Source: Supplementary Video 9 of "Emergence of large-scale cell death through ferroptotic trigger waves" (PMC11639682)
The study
The authors use cultured human retinal pigment epithelial (RPE-1) cells to study ferroptosis, an iron- and lipid-peroxidation-dependent form of cell death. They induce it with erastin, which blocks cystine uptake, and use a local blue-light exposure (photoinduction, 432 nm, area about 0.2 mm²) to raise reactive oxygen species (ROS) at a chosen place and time.

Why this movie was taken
To compare cell populations given different erastin doses. Six panels, labelled by dose: top row 0.3, 0.6 and 1.25 µM; bottom row 2.5, 5 and 10 µM. Yellow is CellROX, a general ROS dye. Cyan to white is a nuclear dye whose fluorescence increases when a cell dies. The dashed red circle is not explained in this caption; in the paper's other videos a red circle marks the photoinduction area. The printed clock runs from 0 h to 7 h; its zero is probably the time of photoinduction, but this is not stated. Scale bar 400 µm.

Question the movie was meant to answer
What happens to ROS and cell death over space and time at each erastin dose?

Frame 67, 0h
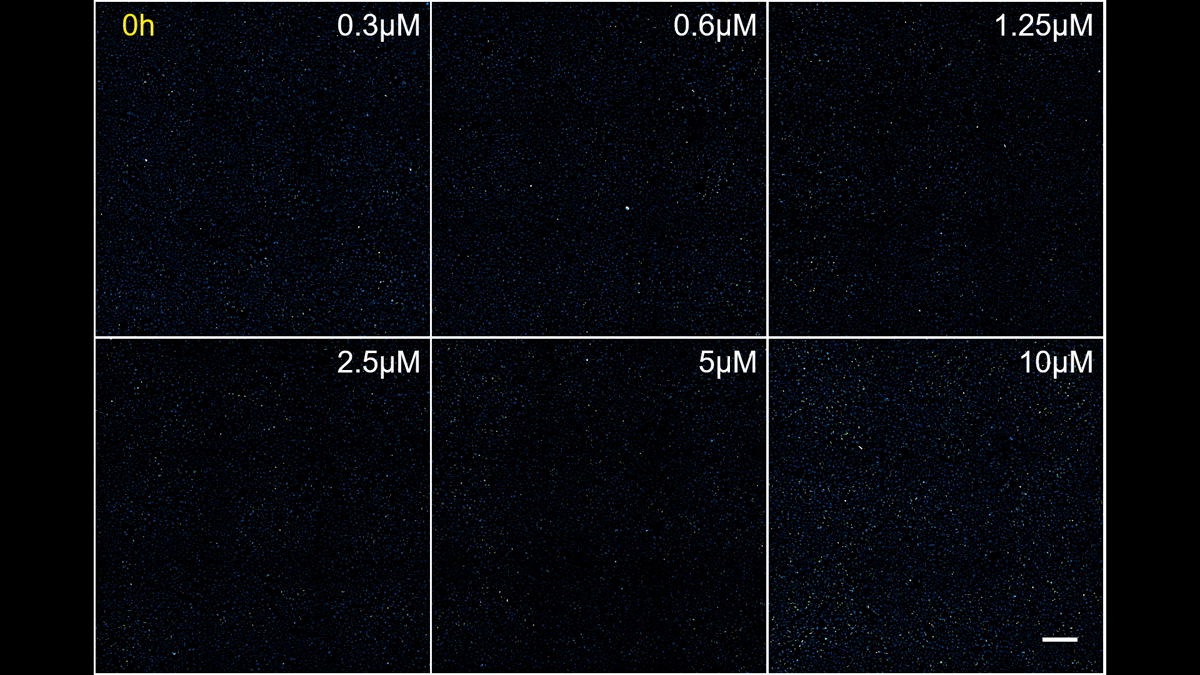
Each panel holds a near-continuous sheet of thousands of RPE-1 cells whose survival depends on keeping iron-driven lipid peroxidation in check. Normally these cells import cystine through system xc⁻, reduce it to cysteine and build glutathione, which GPX4 uses to detoxify lipid peroxides. Erastin blocks that import, so from 0.3 to 10 µM the cells should hold progressively less antioxidant reserve while iron keeps converting peroxides into radicals. The experiment asks how a sheet weakened to each degree handles ROS: whether a local burst is quenched where it starts, or whether oxidation and death pass from cell to cell.

At 0 h the sheets are intact and almost entirely alive at every dose. Nearly all nuclei carry only the faint death-dye signal of living cells, with a few isolated bright ones, such as a single cell at 0.6 µM, probably ordinary background death. CellROX marks only scattered cells, with no focus or front, so no region has yet become collectively oxidised. The 10 µM sheet shows more CellROX-positive cells and brighter nuclei, which may mean that strong cystine deprivation has already raised its oxidative stress, although uneven staining or cell density could do the same; the intermediate doses show no graded rise.

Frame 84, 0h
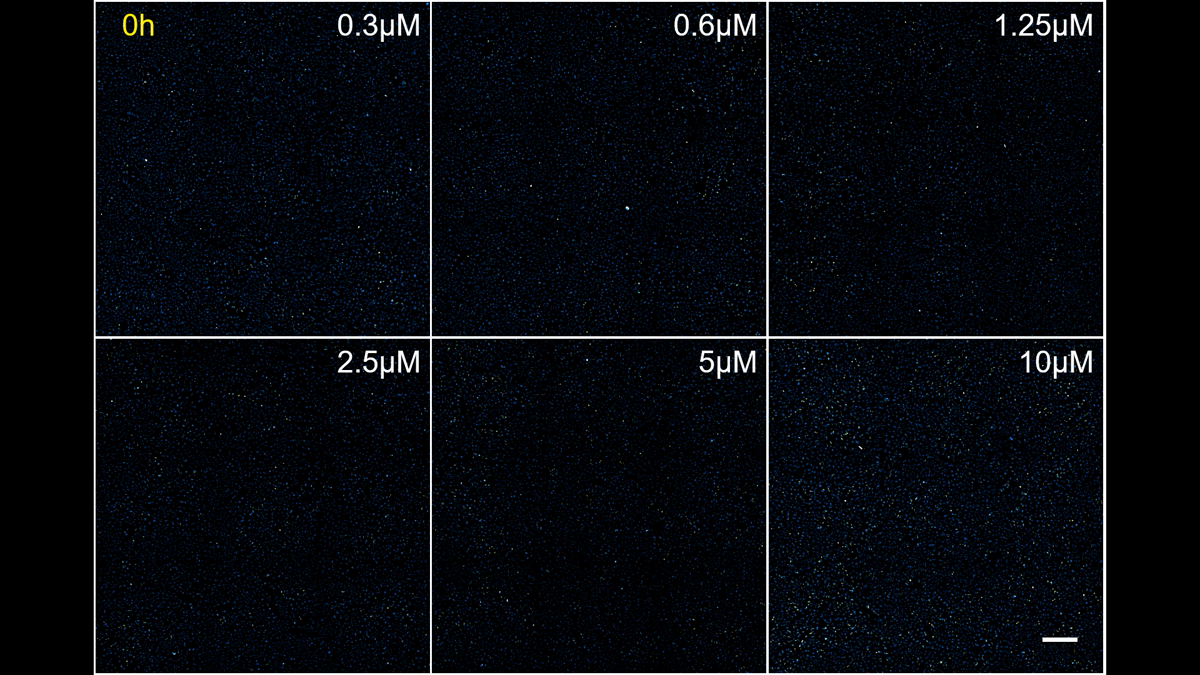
The RPE-1 sheets show no biological change at any erastin dose. The same scattered cells carry CellROX signal, the same isolated nuclei are bright with the death dye, including the single one at 0.6 µM, and no oxidised focus or dying patch has formed. The clock still reads 0 h and even individual cells have not shifted, so this is probably the same time point held on screen. It therefore cannot tell us whether the cells are holding their peroxides steady, nor whether the stronger CellROX and nuclear signal at 10 µM is rising or is just a fixed difference in staining or density.

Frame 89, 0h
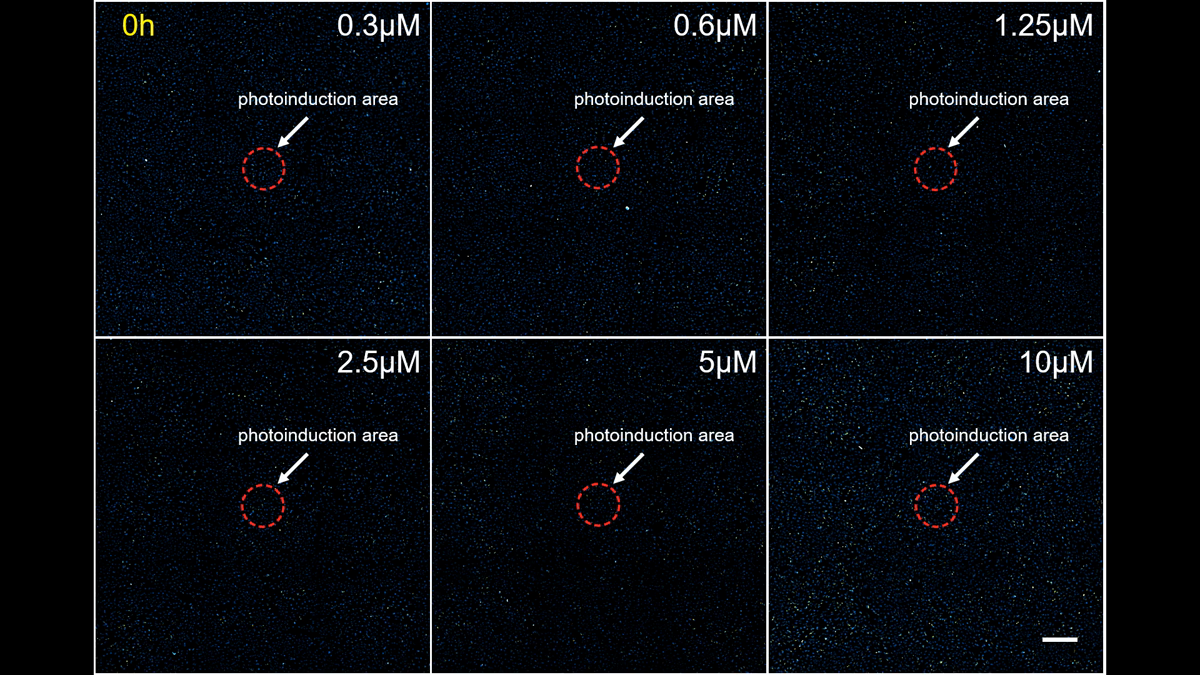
The RPE-1 sheets have still not responded. At every erastin dose the same cells carry CellROX and the same few nuclei are bright with the death dye, and the clock remains at 0 h. What is new is the label confirming that the circle marks the photoinduction area, roughly 0.5 mm across and only about one-hundredth of each imaged sheet.

Cells inside the circle look like their neighbours, with no local rise in CellROX or death dye, so this image was probably taken before the light, or before its effect became detectable. Blue light probably generates ROS through light-absorbing molecules in the cells, such as flavins or porphyrins, giving this small group an oxidative load that the surrounding cells do not receive. Later CellROX or death advancing outward from the circle would therefore suggest spread between cells, whereas scattered changes elsewhere would point to erastin stress alone.

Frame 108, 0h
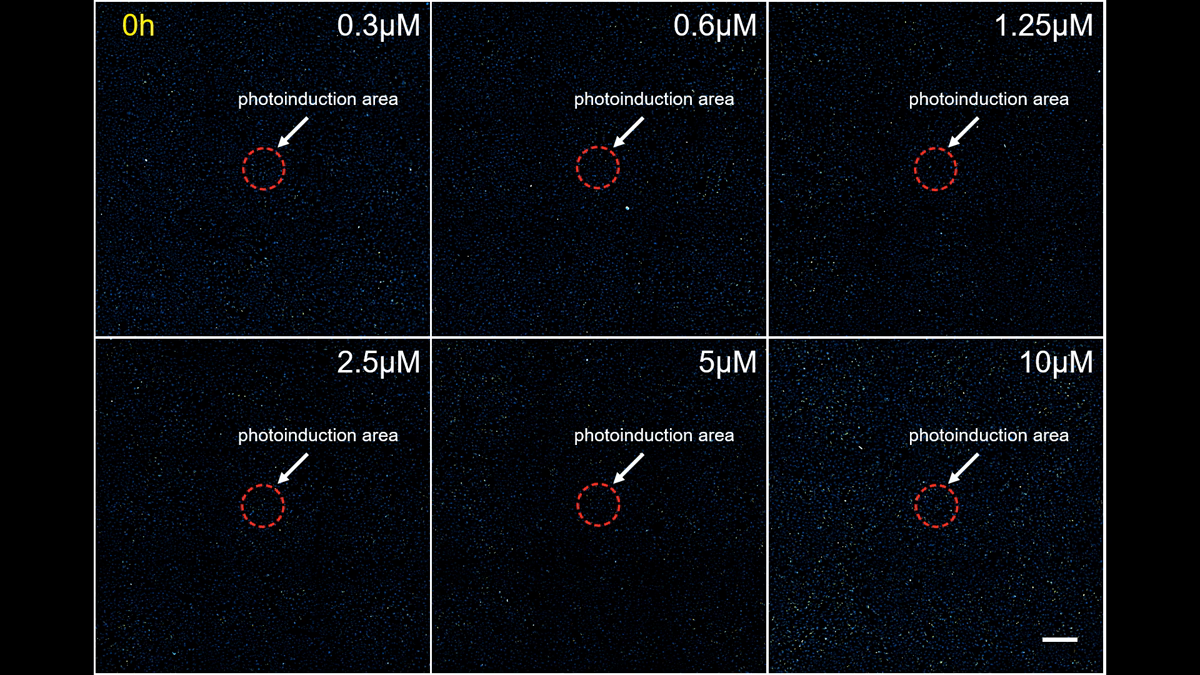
The RPE-1 sheets show no biological change at any erastin dose. The same individual cells carry CellROX signal and the same few nuclei are bright with the death dye. Cells inside each photoinduction area still match their neighbours. With the clock still at 0 h and no cell having moved, this is almost certainly the same time point held on screen, so it is not evidence that the cells are resisting the light or buffering their peroxides.

It does fix the baseline: before any visible response, no dose has an oxidised focus or a patch of death, and the 10 µM sheet alone starts with a higher scattered signal. A later rise at that dose will therefore have to be judged against its own starting level.

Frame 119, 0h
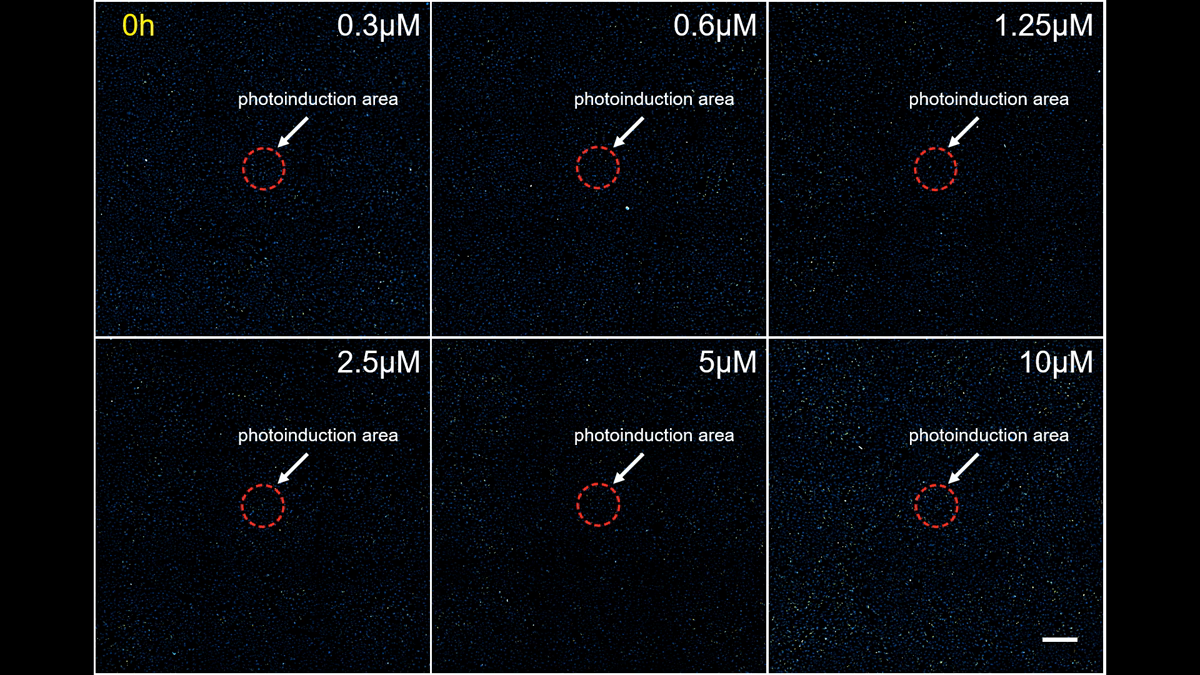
The RPE-1 sheets remain in their starting state at every erastin dose: the same scattered cells carry CellROX, the same few nuclei are bright with the death dye, and cells inside the photoinduction areas still match their neighbours. The clock still reads 0 h, so this is most likely the same time point held on screen and says nothing about how fast the cells respond.

The similar, low CellROX signal from 0.3 to 5 µM does not show that these cells have equal defences. CellROX reports ROS that are present, not how much glutathione or GPX4 activity remains, so sheets that look alike here could differ widely in reserve. That hidden difference would probably show only once the light-induced ROS challenge them.

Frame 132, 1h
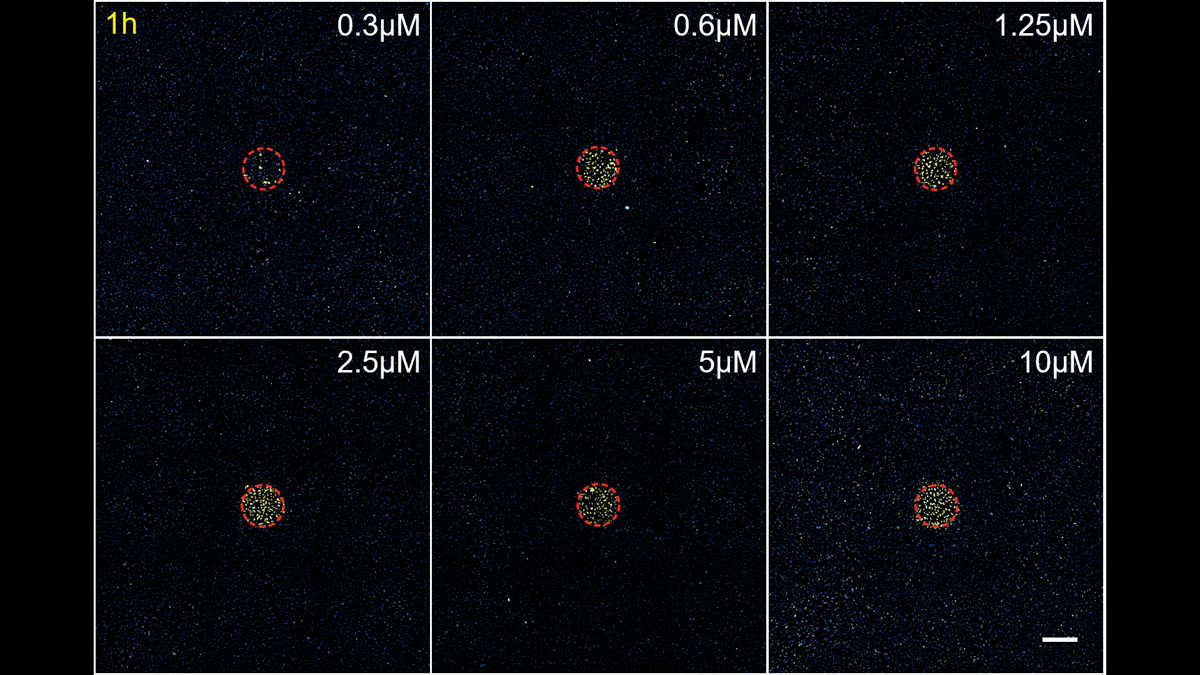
The illuminated RPE-1 cells have become strongly oxidised, and the outcome depends on erastin dose. From 0.6 to 10 µM, most cells inside the photoinduction area now carry bright CellROX signal, whereas at 0.3 µM only a handful do. If all sheets received the same light, the cells at 0.3 µM probably kept enough cystine uptake and glutathione to quench most of the burst. This supports the earlier idea that similar baselines hid different reserves, with a threshold between 0.3 and 0.6 µM. Above it the response is not clearly graded: 5 µM looks no stronger than 2.5 µM.

The oxidised patches largely end at the edge of the lit area, and cells beyond remain near baseline, including at 10 µM, so there is no clear spread yet. The signal may reflect continuing ROS production or dye oxidised during the light, because oxidised CellROX can persist. The lit cells show no distinct wave of death-dye brightening, so oxidation probably precedes death.

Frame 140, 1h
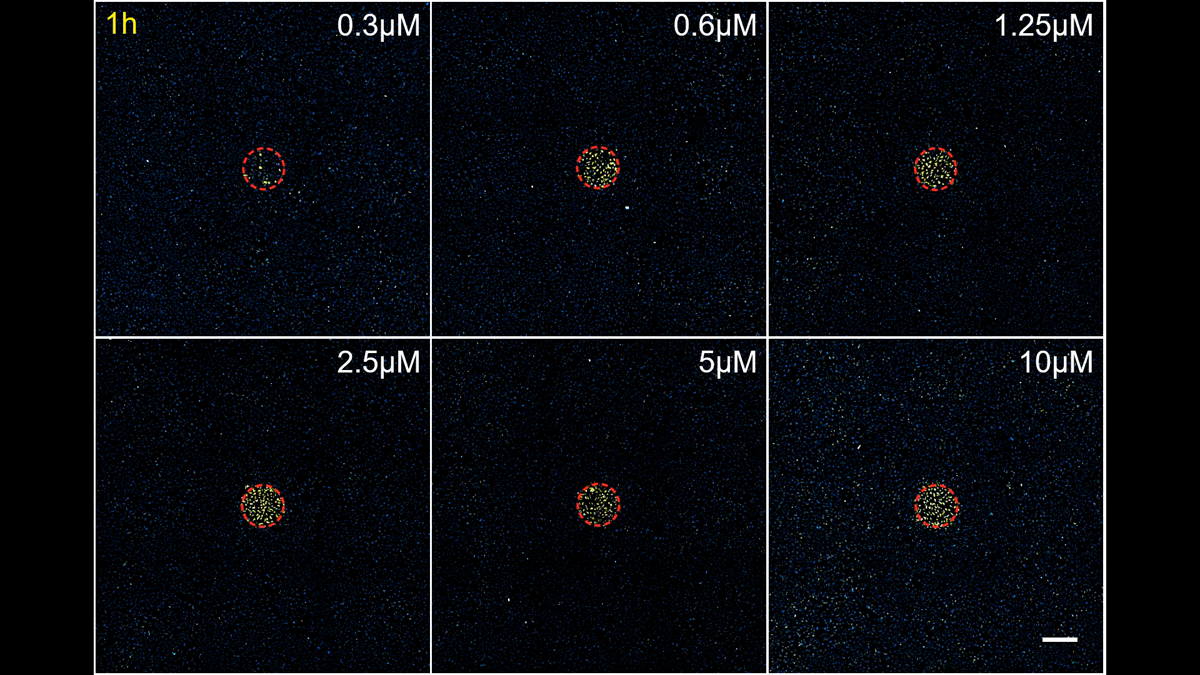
The RPE-1 sheets show no further response at any erastin dose. The same individual cells in each photoinduction area carry CellROX, the oxidised patches keep the same edge, and no additional nuclei have brightened with the death dye. With the clock still at 1 h and no cell having moved, this is almost certainly one time point held on screen, so it cannot show whether oxidation has stalled at the edge of the lit area.

The 0.3 µM sheet does show how uneven the response is between cells: about ten lit cells are strongly CellROX-positive while close neighbours inside the same area stay near baseline. If the light was even across the area, these cells probably differ in glutathione, labile iron or oxidisable lipid, and only the weakest were overwhelmed. Higher erastin doses would then push most cells past that limit, which fits the nearly uniform response from 0.6 µM upward.

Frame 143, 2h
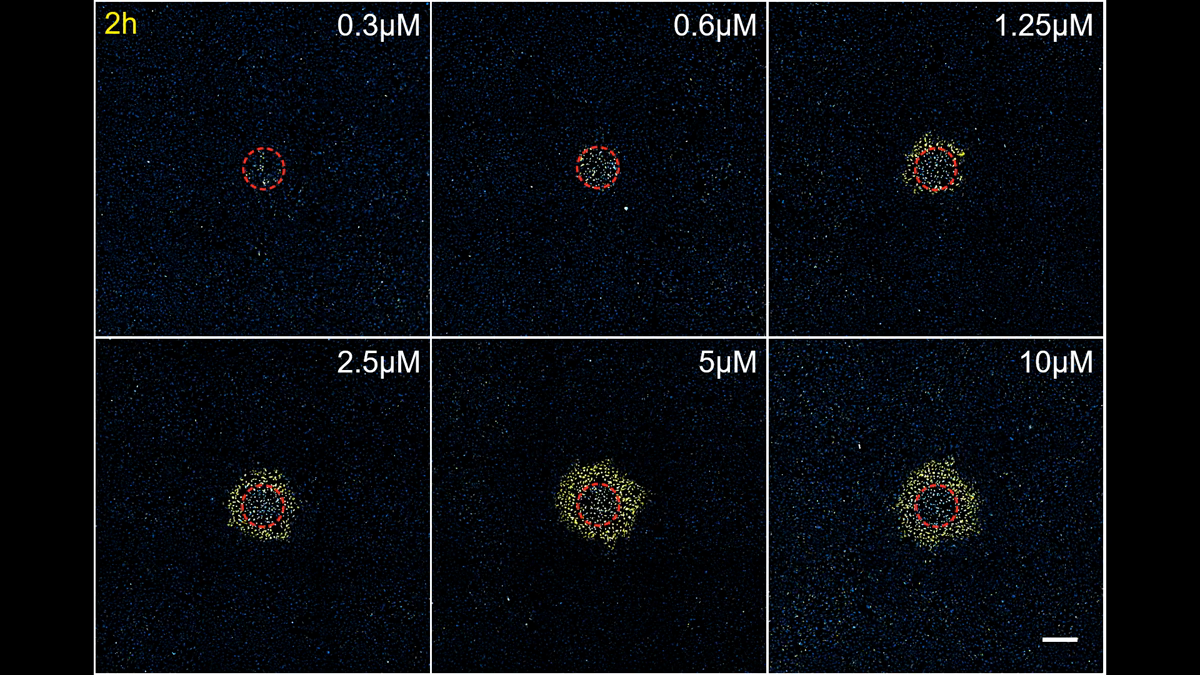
Oxidation is now passing from the illuminated RPE-1 cells to cells that were never lit, and death follows it. At 1.25 µM and above, CellROX-positive cells form a collar outside the photoinduction area. The collar is patchy and lopsided at 1.25 µM, reaches about 150 µm at 2.5 µM, and about 250 µm at 5 and 10 µM, averaging roughly 4 µm/min if spread began near 1 h. Inside the circles, CellROX has faded while nuclei have brightened with the death dye, probably because ruptured cells lose the oxidised probe. This supports oxidation preceding death.

At 0.3 and 0.6 µM the oxidised cells also appear to be dying, but at most a few neighbours just outside are affected. Spread therefore needs more erastin than local killing does. Neighbours with depleted glutathione probably amplify incoming peroxides through iron-driven peroxidation and pass them on, whereas better-protected cells quench them. Diffusion from the lit cells alone could still contribute; whether the front keeps its speed will help separate the two.

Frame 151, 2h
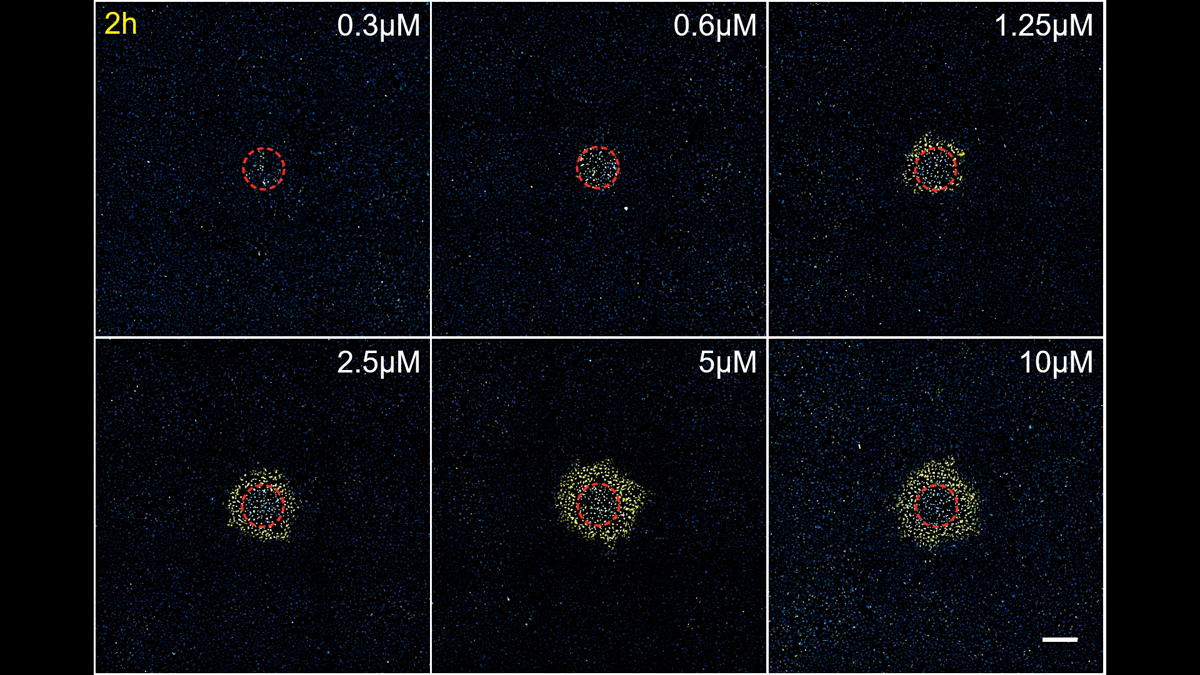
The RPE-1 sheets show no further oxidation or death at any erastin dose. The same cells make up each CellROX-positive collar and the clock still reads 2 h, so this is almost certainly one time point held on screen, not a front that has stopped.

The held pattern does show how oxidation is organised. At 2.5 µM and above, the collar is continuous with the lit area and ends within a few cells, with no separate oxidised patches ahead of it. That favours transfer between nearby cells over independent erastin-driven failures across the sheet. The collars at 5 and 10 µM are similar in size, despite the higher background at 10 µM. Erastin has probably already blocked most cystine uptake by 5 µM, so doubling the dose removes little more protection.

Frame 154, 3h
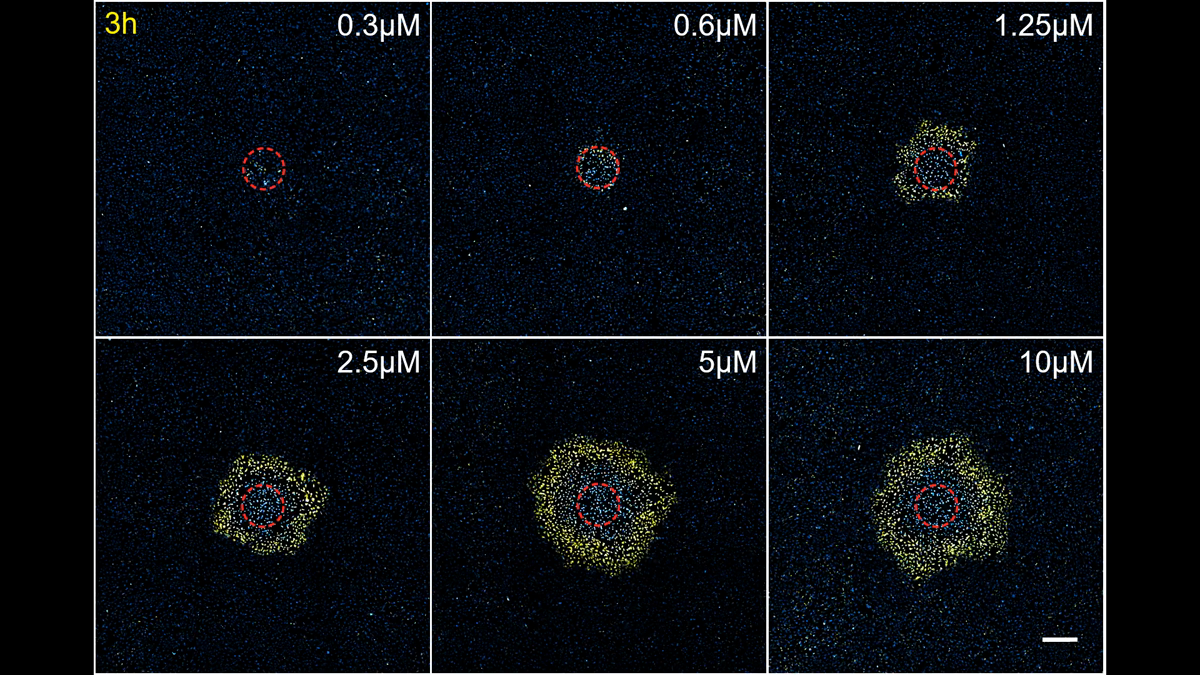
Oxidation now travels through the RPE-1 sheets as what looks like a self-renewing front wherever erastin is high enough. Between 2 and 3 h, the CellROX edge advanced by roughly 130 µm at 1.25 µM, 180 µm at 2.5 µM and nearly 300 µm at 5 and 10 µM, or about 2, 3 and just under 5 µm/min. At the higher doses it has not slowed, whereas diffusion from the lit cells alone should slow and dilute with distance. This favours a relay in which each newly oxidised cell regenerates the signal, probably through iron-driven peroxidation, although two intervals cannot settle it.

Never-lit cells just outside the circle, CellROX-positive at 2 h, have now largely lost that signal while their nuclei are bright with the death dye. Death therefore follows oxidation by roughly an hour, leaving a dead core behind an oxidised rim. At 0.3 µM the damage stays at the lit area. At 0.6 µM it reaches only one or two cells past the edge, where a thin fringe of nuclei is brightening, so the signal probably leaks outward but most surrounding cells still quench it.

